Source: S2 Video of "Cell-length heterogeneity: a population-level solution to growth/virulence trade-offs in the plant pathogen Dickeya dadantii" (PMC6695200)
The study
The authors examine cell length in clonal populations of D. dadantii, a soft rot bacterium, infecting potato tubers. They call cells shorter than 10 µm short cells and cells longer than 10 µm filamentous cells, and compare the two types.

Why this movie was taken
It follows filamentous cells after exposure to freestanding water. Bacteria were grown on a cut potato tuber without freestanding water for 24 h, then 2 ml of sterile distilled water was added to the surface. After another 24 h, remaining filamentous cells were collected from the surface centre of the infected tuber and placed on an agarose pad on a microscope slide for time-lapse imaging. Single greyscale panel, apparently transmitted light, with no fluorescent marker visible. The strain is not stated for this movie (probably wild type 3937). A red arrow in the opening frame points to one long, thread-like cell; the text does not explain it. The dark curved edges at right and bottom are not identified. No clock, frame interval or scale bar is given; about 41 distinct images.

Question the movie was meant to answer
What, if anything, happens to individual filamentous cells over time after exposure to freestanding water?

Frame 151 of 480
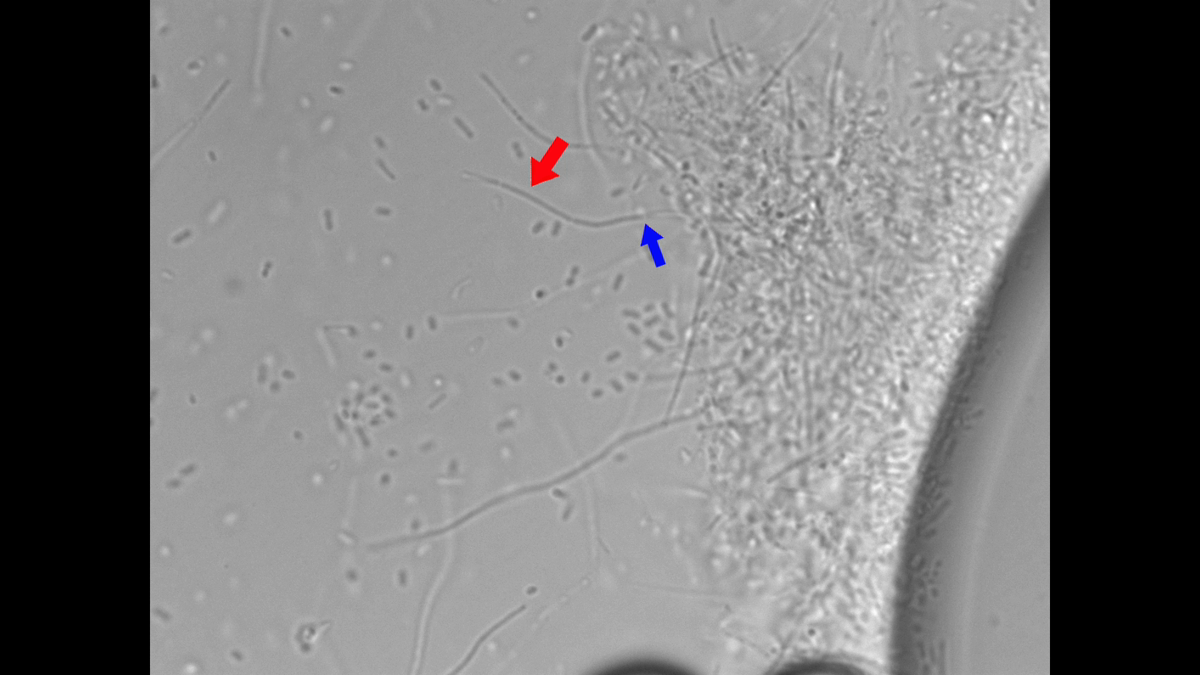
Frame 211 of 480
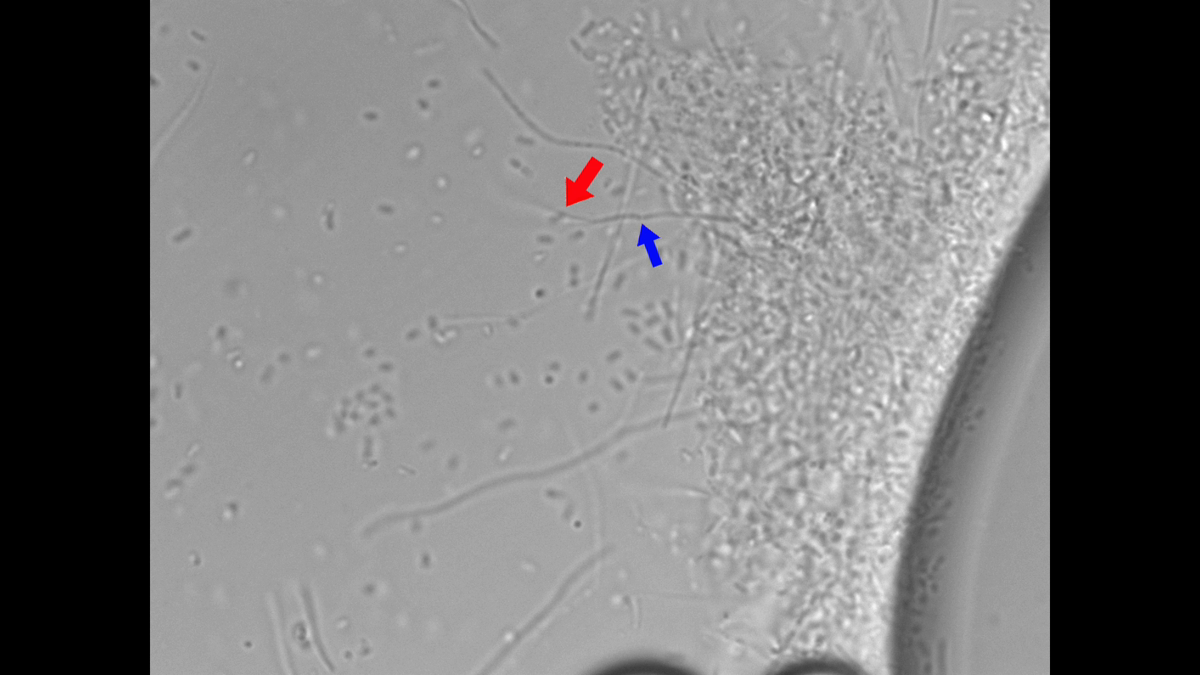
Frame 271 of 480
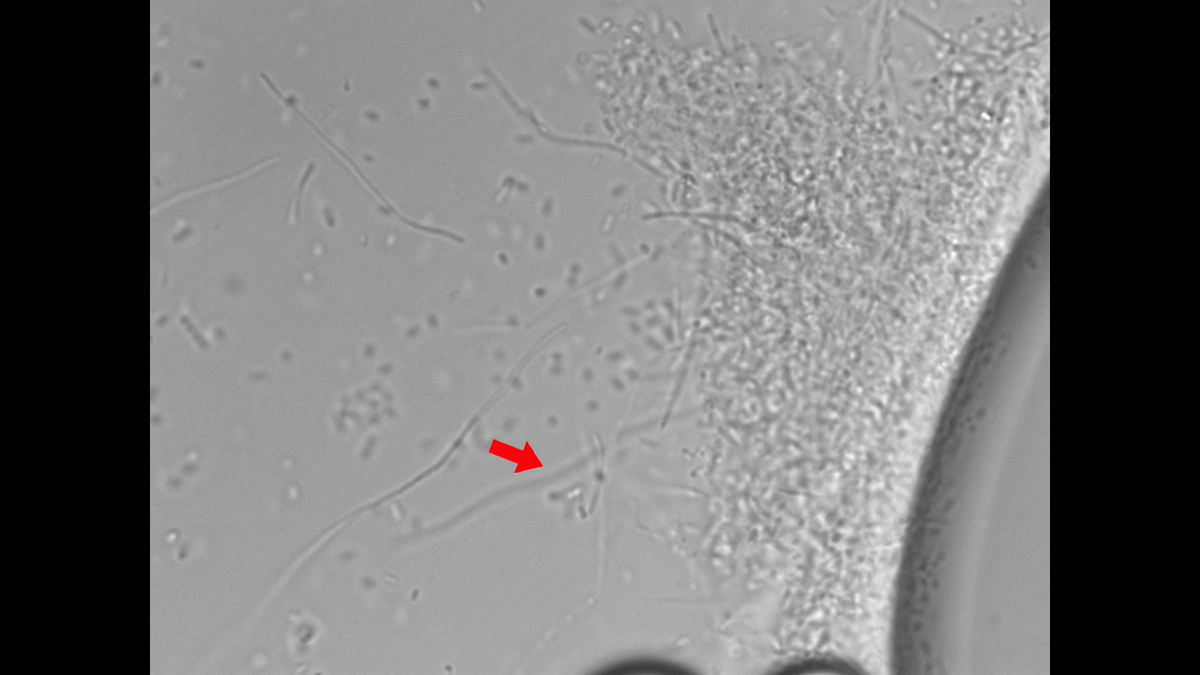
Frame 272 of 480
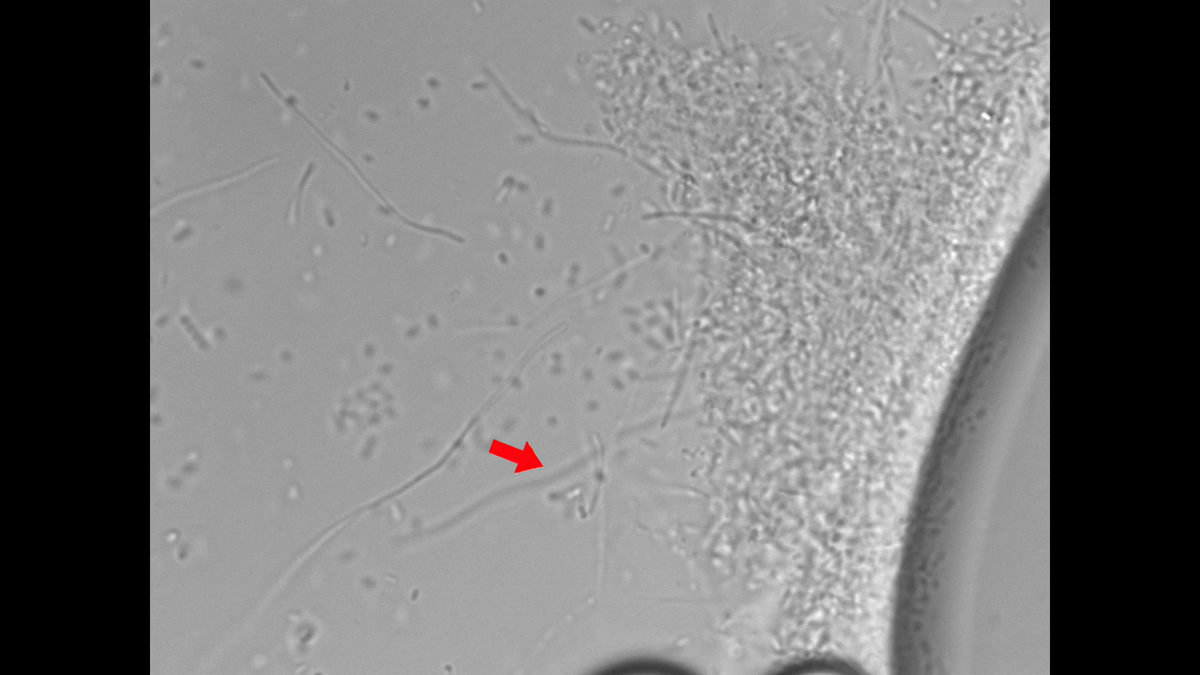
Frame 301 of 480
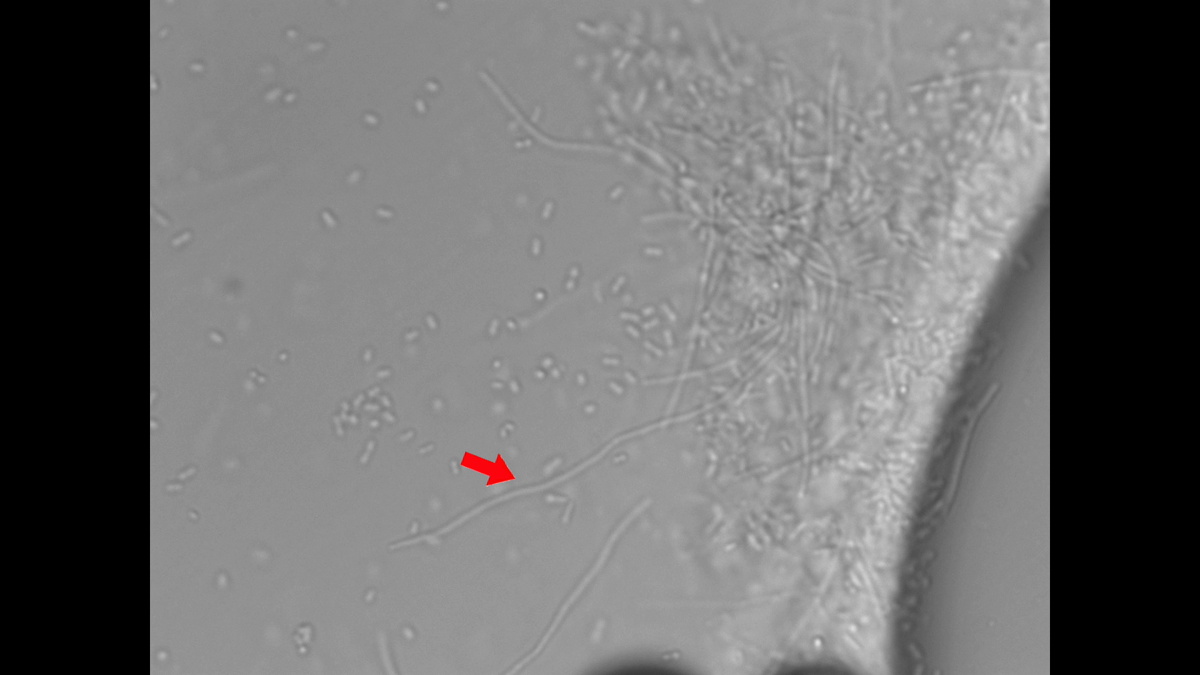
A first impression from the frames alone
Two filaments each become jointed at one point, stay joined there, then part at that same point. Seen: the first filament carries a kink and pale break just outside the mass in several successive images, then the outer part is gone by 241-246 and a rooted part ends there. The second runs unbroken at 301-310, shows a break by 336, pivots sharply at 361 and has parted by 401. Established: in related rods septum closure and hydrolysis of the shared wall are separable steps. Inference: water-exposed filaments divide by closing a septum first and separating later, and the still-joined state acts as a flexible hinge. No septum is directly resolved, so clean mechanical breakage at a weak site remains possible.

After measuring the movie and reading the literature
Two bacterial threads each part where gapped
In 2 of 2 arrowed thread-like Dickeya cells, a narrow gap is seen at one spot while the outer part is still attached, and the thread later ends at that spot; ordinary cell division is the likeliest cause, but the cause was not tested and a break at a weak point is possible.

What is untested comes first. Nothing in this movie shows a septum, a closed membrane or a force, so the proposed order (septum first, separation later) cannot be decided here. What can be checked is whether two long Dickeya cells show a gap while still attached, then part there.

They do, in 2 of 2 arrowed filaments, though the evidence is uneven. The movie is 16 still images without a clock. In the first filament a gap lies at x = 641-644 px in four successive images, and in the next image the rooted part ends at 642-644. A line test along the filament was strong in only one of those images, and in none after retracing, so the case rests on the fixed place and the matching end. In the second filament no distinct gap is seen in image 11, but contrast falls to 2.3 against 9.5 in image 12. One image later the outer part has turned about 43 degrees there, and then it is gone.

Several results speak against the first reader's story. Weaker dips near the second site appear in images 6 and 8, where another thread lies close, so the start of the gap is uncertain. Dips also occur elsewhere, and on a third rooted filament that did not part, so a dip alone means little. The second site was already bent in image 2, and the first filament swung 32 degrees before a gap was visible. A hinge is therefore suggested by one turn in one filament. The second filament's rooted part also faded from 18.8 to 10.5, by defocus or loss of content, while the first one's did not fade.

Late cell division remains the likeliest cause (about 65%). The source shows segmented nucleoids in such filaments, and E. coli daughters share a wall that enzymes must split. Breakage at a weak, bent place is the main rival (about 20%): other filaments drift across the second one before it parts. Both may act together; linked E. coli in liquid form longer strings without flagella.

The authors call the event division and their own blue arrows mark both places. The nearest paper opened follows E. coli filaments reverting to rods, with constriction before parting. What is left as new is small: a gap seen while attached, in two Dickeya cells that the authors chose. The other movie cannot test it, and there is no control without water.

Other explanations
1. Mechanical breakage at a weak or bent site (about 20%). For: drifting threads and rods cross or touch filament 2 in images 9-10; the site was bent beforehand; contrast of the rooted part fell after image 11, which could be leakage but also defocus. Against: filament 1's gap persists for four images while attached, and its rooted part did not fade. Flow may also only finish a division.
2. Two threads lying end to end that drift apart (about 10%). For: filament 1's inner part is at another focus and its continuity in images 2-4 is poor; filament 2 has early dips near the site. Against: filament 2 looks continuous in images 2, 4 and 11 (z -1.3 to -1.6) and swings while attached.
3. Focus, crossing or arrow artefact (about 5%). For: dips elsewhere without parting. Against: fixed place, matching end, arrow check.

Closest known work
PMC9233674 (opened in part) is nearest: uropathogenic E. coli filaments reverting to rods on agarose; constriction precedes division, and DamX stays at the site until after membrane closure. Same: filaments of an enterobacterium dividing at discrete sites in resolved steps. Differs: host, markers, mostly near-pole pinching. Left as new: only that 2 Dickeya filaments, recovering after water, show a gap while attached, and 1 turns there.
PMC6695200 (source, opened in part): same event, arrowed and called division.
PMC5533458 (opened in part): E. coli septal wall shared, then split by amidases; blocked cells stay as chains. Differs: mutants, rods.
PMC2818839 (opened in part): divided E. coli stay linked in strings in liquid, longer without flagella, which the authors take to mean motion disfavours the link. Differs: normal-length cells.
PMC6786863 (opened in part): flexible Proteus and Vibrio swarmer cells that later divide. Differs: no joint studied.
PMC5061873 (abstract only): FtsZ-deprived filaments resume division at retained sites.

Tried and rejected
A check profiles took arrow pixels as background; its dips in images 7-8 were discarded. In a check many control dips (filament 2 and the third filament) fell on my hand-placed trace points; I retraced with points snapped to the thread and away from the joint, which removed most but not all, and kept the filament 2 image 12 dip. Traces that jumped off the thread (filament 1 image 3 inner, filament 2 image 11 outer; a check: filament 1 image 5) were not used. Column profiles for filament 2 are confounded by crossing objects. The freed outer pieces could not be identified afterwards. My first draft said that both rooted parts kept their contrast; a check shows this for filament 1 only.

